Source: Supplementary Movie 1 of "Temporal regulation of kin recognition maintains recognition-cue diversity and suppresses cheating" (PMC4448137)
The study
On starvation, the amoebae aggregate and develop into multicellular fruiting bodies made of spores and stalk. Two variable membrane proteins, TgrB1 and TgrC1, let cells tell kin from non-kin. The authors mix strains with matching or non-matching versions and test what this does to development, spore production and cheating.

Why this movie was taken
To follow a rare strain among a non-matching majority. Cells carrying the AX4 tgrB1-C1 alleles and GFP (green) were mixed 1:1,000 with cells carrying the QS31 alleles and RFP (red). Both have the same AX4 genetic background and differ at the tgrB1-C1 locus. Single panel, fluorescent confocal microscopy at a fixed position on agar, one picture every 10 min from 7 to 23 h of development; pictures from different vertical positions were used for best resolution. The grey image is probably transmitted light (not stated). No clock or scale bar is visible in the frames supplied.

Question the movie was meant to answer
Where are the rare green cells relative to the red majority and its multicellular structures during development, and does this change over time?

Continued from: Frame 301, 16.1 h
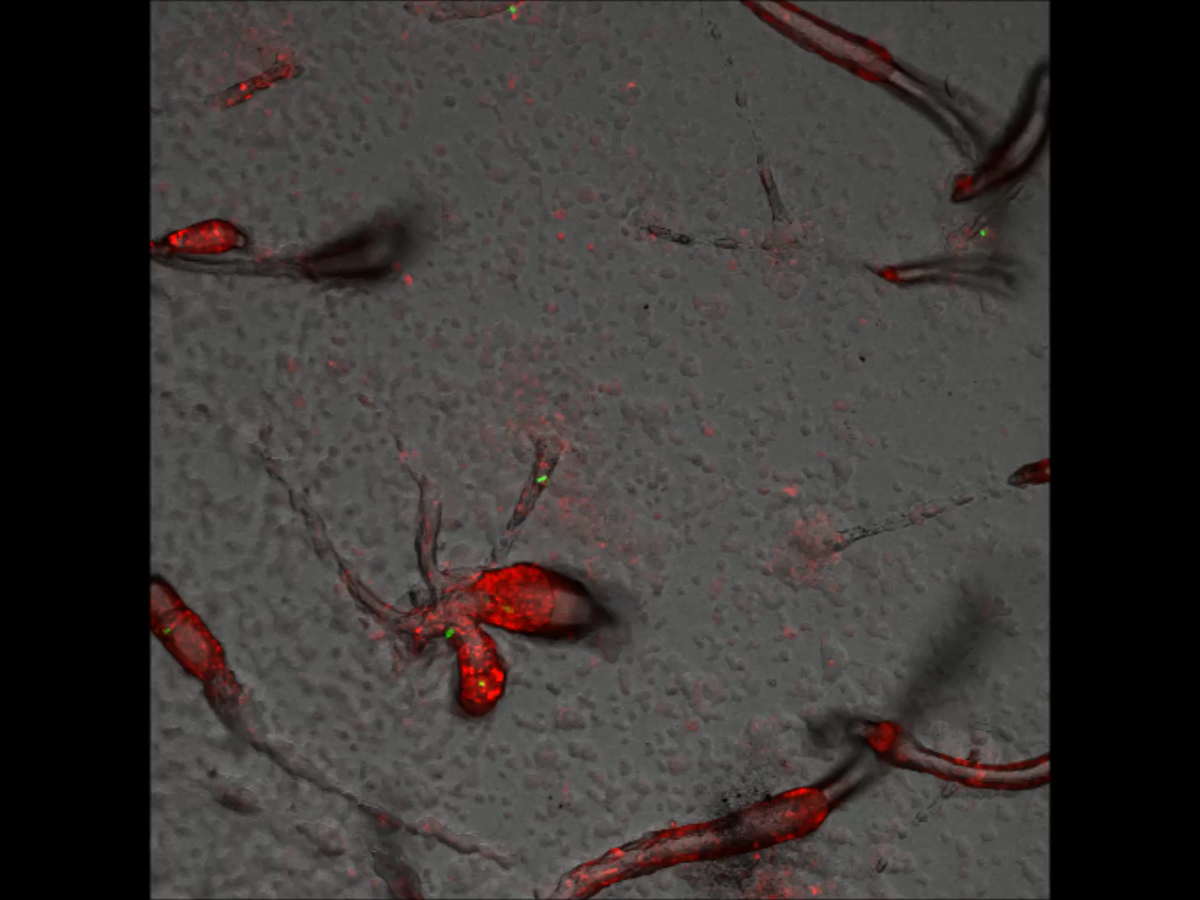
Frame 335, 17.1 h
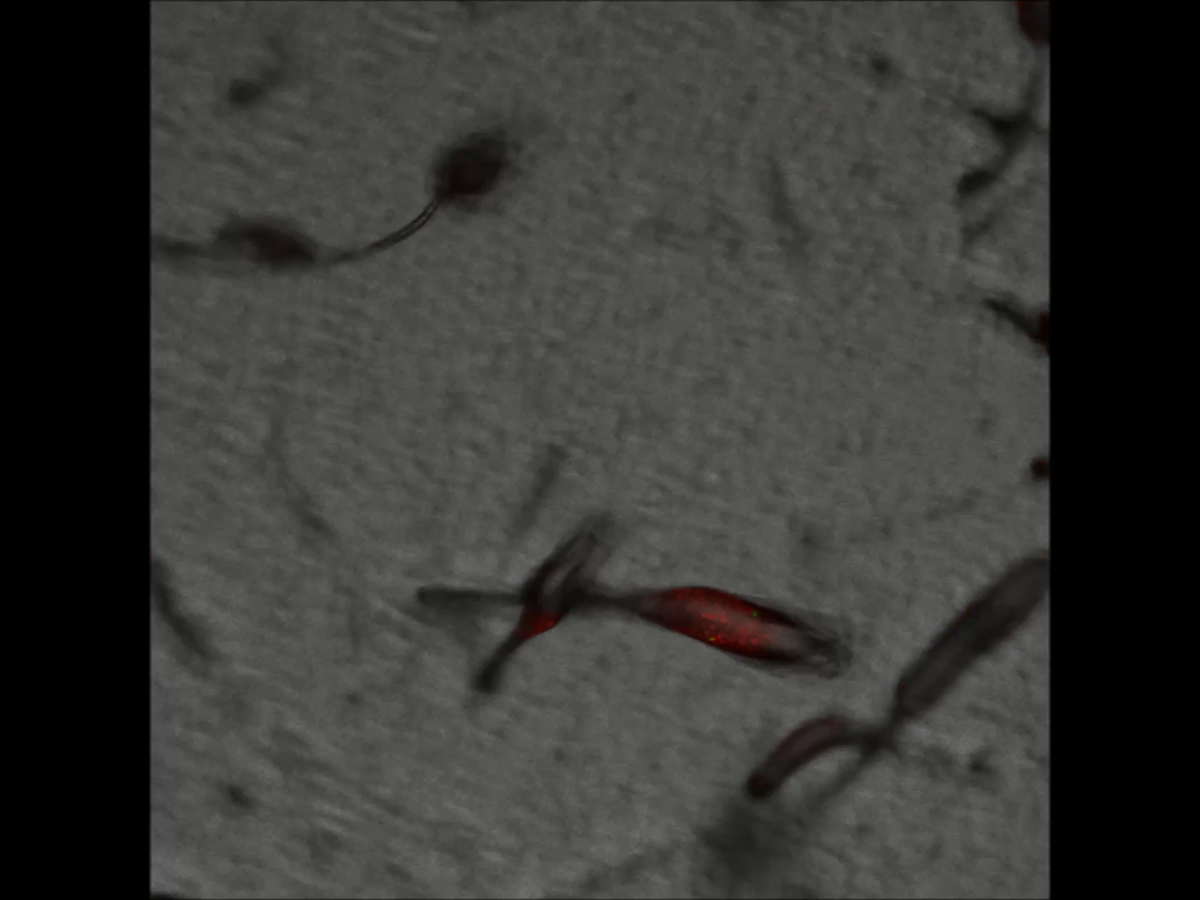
The multicellular bodies are lifting off the agar, and culmination is probably beginning in one of them. Near the left edge, a body rises from its long base and by 17.1 h carries a rounded head on a slender stalk-like support. In known development, prestalk cells build a cellulose stalk that lifts the prespore mass. A separate short slug with a blunt front creeps along this body's trail and stays low beside the stalk. The larger central body draws its RFP rear forward until only a small patch remains near the substrate by 16.9 h, while its smaller companion contracts and tilts upward. With the higher focal plane at 17.1 h, RFP fills much of the larger body, including regions that had been out of focus.

One GFP cell stays stranded in the old sheath, another behind the junction and a third on the agar at the upper right through 16.9 h. A fourth advances along the thinning tail of an upper-right slug, lagging but still moving. At 17.1 h two distinct GFP spots lie inside the raised central body, so some mismatched cells have been kept through slug merging and lift-off. The focal shift hides substrate cells at 17.1 h, so their disappearance is not loss.

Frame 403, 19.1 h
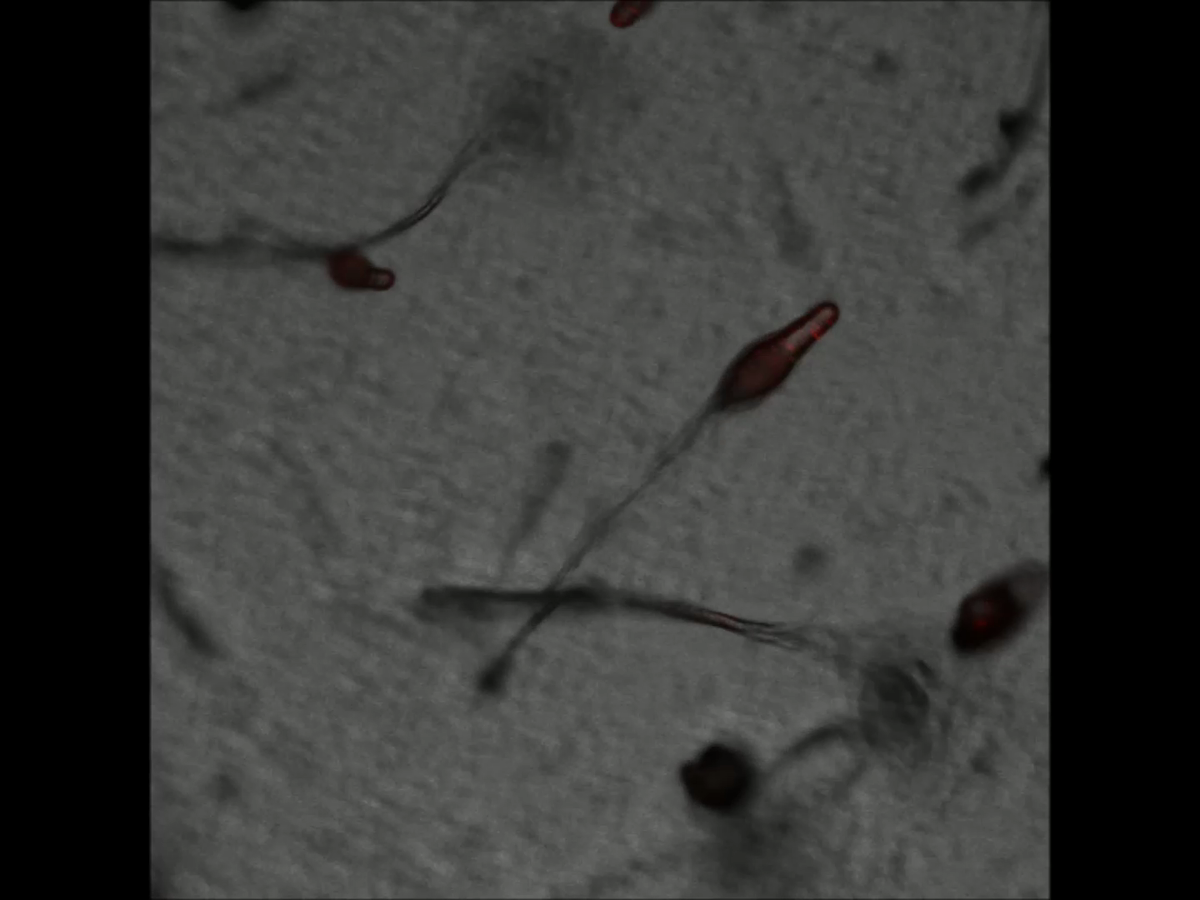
Culmination is now clear: the RFP majority is building fruiting bodies, with prestalk cells probably laying down cellulose stalks that lift the remaining cells. The smaller central body climbs from its base on a lengthening stalk and by 19.1 h has a spindle-shaped head with a narrow tip. The pale axis in that tip may be the stalk tube, which prestalk cells are known to enter from the top before they vacuolate and die. The larger body rises out of focus by about 18.4 h, leaving a thin RFP trace along its stalk, either stalk cells or stragglers.

Near the left edge, the short slug that crept along the raised body's stalk stops beside it. Its leading end turns away from the stalk and becomes a distinct rounded tip by about 18.1 h. This is therefore a separate small group with its own front starting to culminate, not cells newly gathering at the stalk. At the lower right, other bodies shorten and round up.

One GFP cell is still visible in the larger raised body at 17.2 h. None can be identified from then to 19.1 h, but focus lies above the agar and misses much of each head, so neither exclusion nor entry into heads can be judged.

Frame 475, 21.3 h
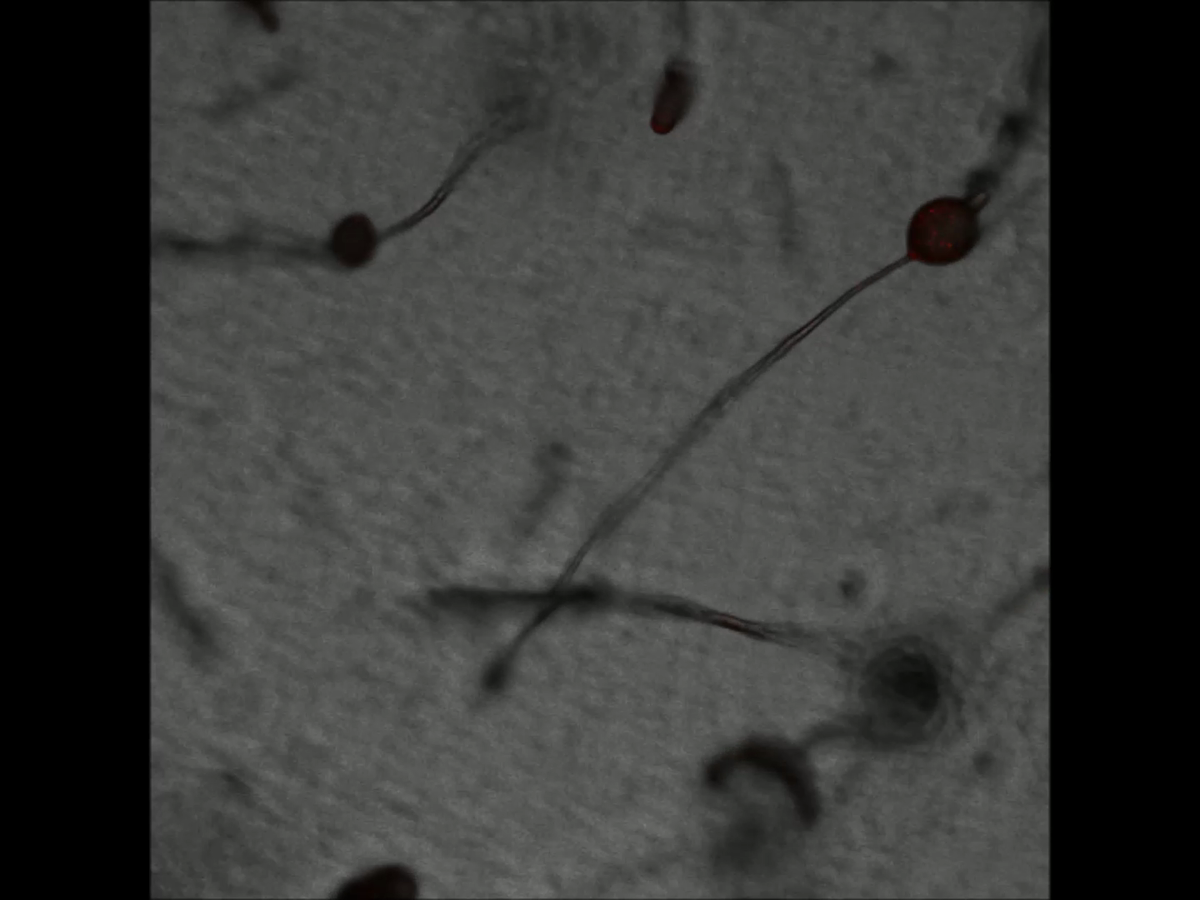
The central fruiting body is finishing culmination, and it carries a GFP cell up with it. Prestalk cells are being used up as the stalk lengthens, and the rest of the RFP cells round into a spore head (sorus). The head climbs steadily, then slows after 20.9 h, while its tip shortens from a long RFP-containing cone to a small, nearly empty loop, probably the end of the stalk tube. From about 19.3 h one compact GFP spot lies in the flank of the head just below the neck. It keeps that place as the head rises, stays clear to about 20.4 h, then fades along with sharp RFP detail, probably as focus changes. A mismatched cell has therefore been retained into the head, outside the tip and the stalk seen below. In known development, prespore cells encapsulate at this stage; these frames do not show whether this cell becomes a spore.

Beside the left stalk, the small group's tip swings upward by about 20.0 h and is absorbed into a round head by 21.3 h, so it has probably completed culmination too. Development is not synchronous: the right-hand body rounds, then rises on a stalk and leaves by 20.9 h, while the lower body only now stretches into an arched finger.

The RFP trace on the larger body's stalk stays put, favouring stalk or stranded cells over climbing stragglers.

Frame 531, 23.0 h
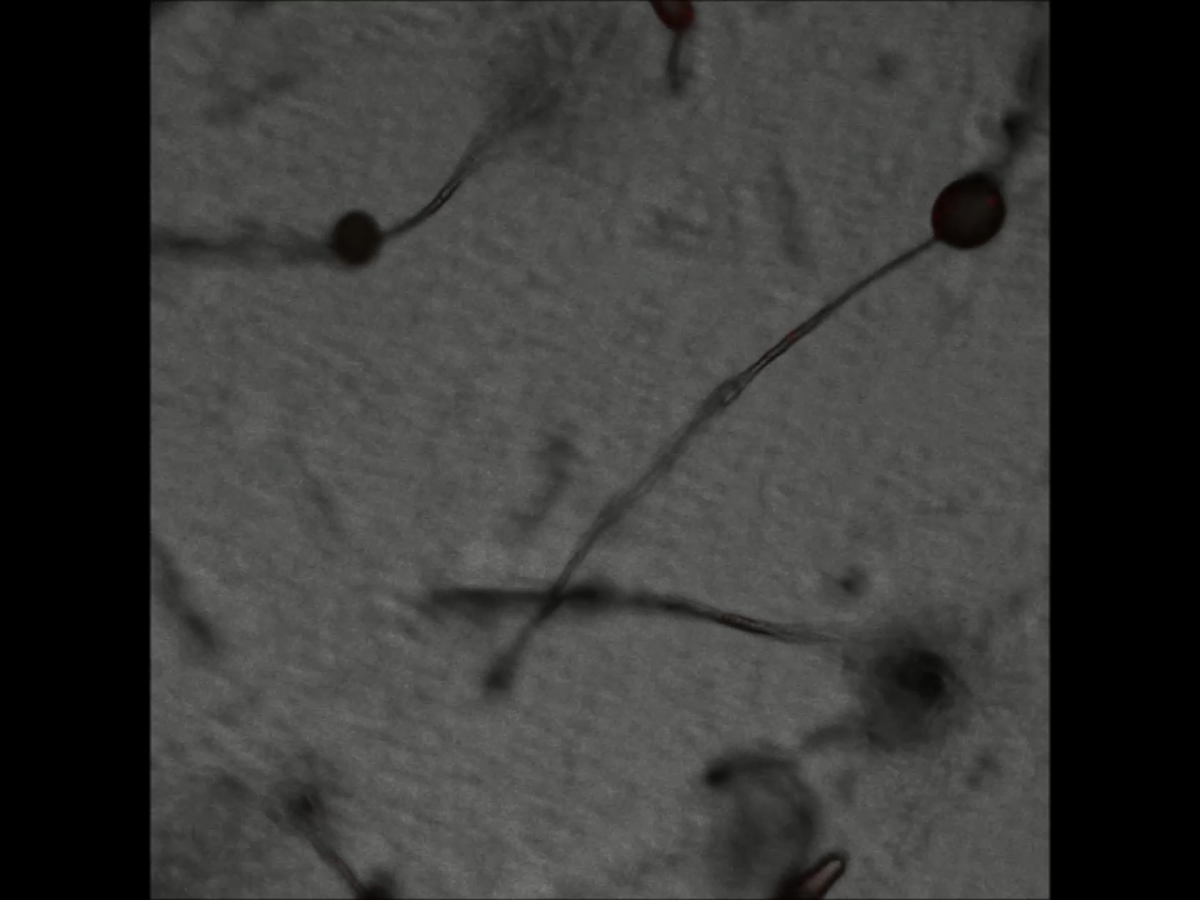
The first fruiting bodies have stopped growing while late ones still culminate. The central sorus edges upward until about 22 h and then stalls, as expected once its prestalk cells are used up. Its tip loop persists to 22.7 h and is not visible at 23.0 h, either drawn into the sorus or turned from view. The sorus becomes dark and its RFP fades, perhaps because maturing spores scatter more light, though focus could contribute. The left sorus barely changes.

Elsewhere, stalk building continues. The upper body bends at 21.9 h, points its tip the opposite way by 22.2 h, then climbs, trailing a stalk. A lower-left body also rises on a stalk, and the arched finger swings round before an RFP-lined tip with a pale axis, probably a stalk tube, appears nearby.

The GFP cell seen earlier in the central head can no longer be made out, as expected if the darkening sorus or the focal plane hides it, so this is not evidence of loss. The movie therefore supports co-aggregation, partial exclusion as aggregates tighten, and then re-entry of some excluded cells into slugs while others are shed. At least one GFP cell reached a fruiting-body head, but the movie cannot show how many became spores or stalk.

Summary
Starved amoebae use cAMP chemotaxis to gather, then adhesion and signalling, including matched TgrB1-TgrC1 binding, to act as one body. Here RFP cells with QS31 alleles drew in streams and compacted into mounds from 7 to 9.2 h, with rare AX4-allele GFP cells among them. As dense cores formed by 10.7 h, several GFP cells moved outward, until about half of those detected lay outside the cores. From about 11 to 12.7 h some of these came back into mounds or finger bases. Slugs crossed the agar by 14 h with GFP cells at the rear, in a departing column front and in trails. Slugs merged and re-emerged from 14.4 to 16.1 h, and both new bodies held GFP cells. Bodies then rose on stalks, and the central head carried a GFP cell from 19.3 to about 20.4 h before maturing to a round sorus. The rare minority did not visibly stop the majority's development. Weak mismatched adhesion or signalling probably explains the exclusion, but the movie measures neither.

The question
Positions do change, and the change partly reverses. GFP cells co-aggregate with the majority (7.0–8.2 h). As mounds tighten, several drift to margins and beyond: at 10.7 h about four of eight detected GFP cells lie outside dense cores, against roughly one sixth of the RFP signal. Some then rejoin. One re-enters the corner mound by 11.1 h, and two enter the central base between about 12.1 and 12.7 h. Later, GFP cells are found in slug fronts and tails and in both merged bodies, while others stay stranded in sheaths or on the agar through 16.9 h. One rides in the central fruiting-body head. The answer is thus early co-aggregation, partial and temporary exclusion, and late re-integration of some cells. With few cells, unresolved depth and no matched 1:1,000 control shown, exclusion cannot be firmly assigned to allele mismatch, and the final share of spores and stalk is unknown.

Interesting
1. Excluded GFP cells come back as aggregates become fingers and slugs. Recognition may matter mainly while mounds tighten, with later signals, the sheath or other adhesion taking cells back. Moderately sure of re-entry, since depth is unresolved; the cause is a guess. Test: track cells in 3D alongside matched rare cells, and switch Tgr expression at different stages.

2. Separate slugs meet, apparently merge, and leave as two bodies (14.4–16.1 h), both holding GFP cells. Slugs may exchange cells and rescue laggards, so groups need not be fixed after aggregation. Contact is clear; mixing of RFP cells is not. Test: pair differently labelled slugs, with matched or mismatched alleles, and count cells in each product.

3. A GFP cell stays in the flank of the central head, just below its neck, as the stalk lifts it (19.3–20.4 h). A rare mismatched cell can thus reach a spore-bearing structure. Sure of its place in projection, not of its fate, since a cell near the neck need not be prespore. Test: use a prespore reporter in the rare strain and plate spores from single heads.

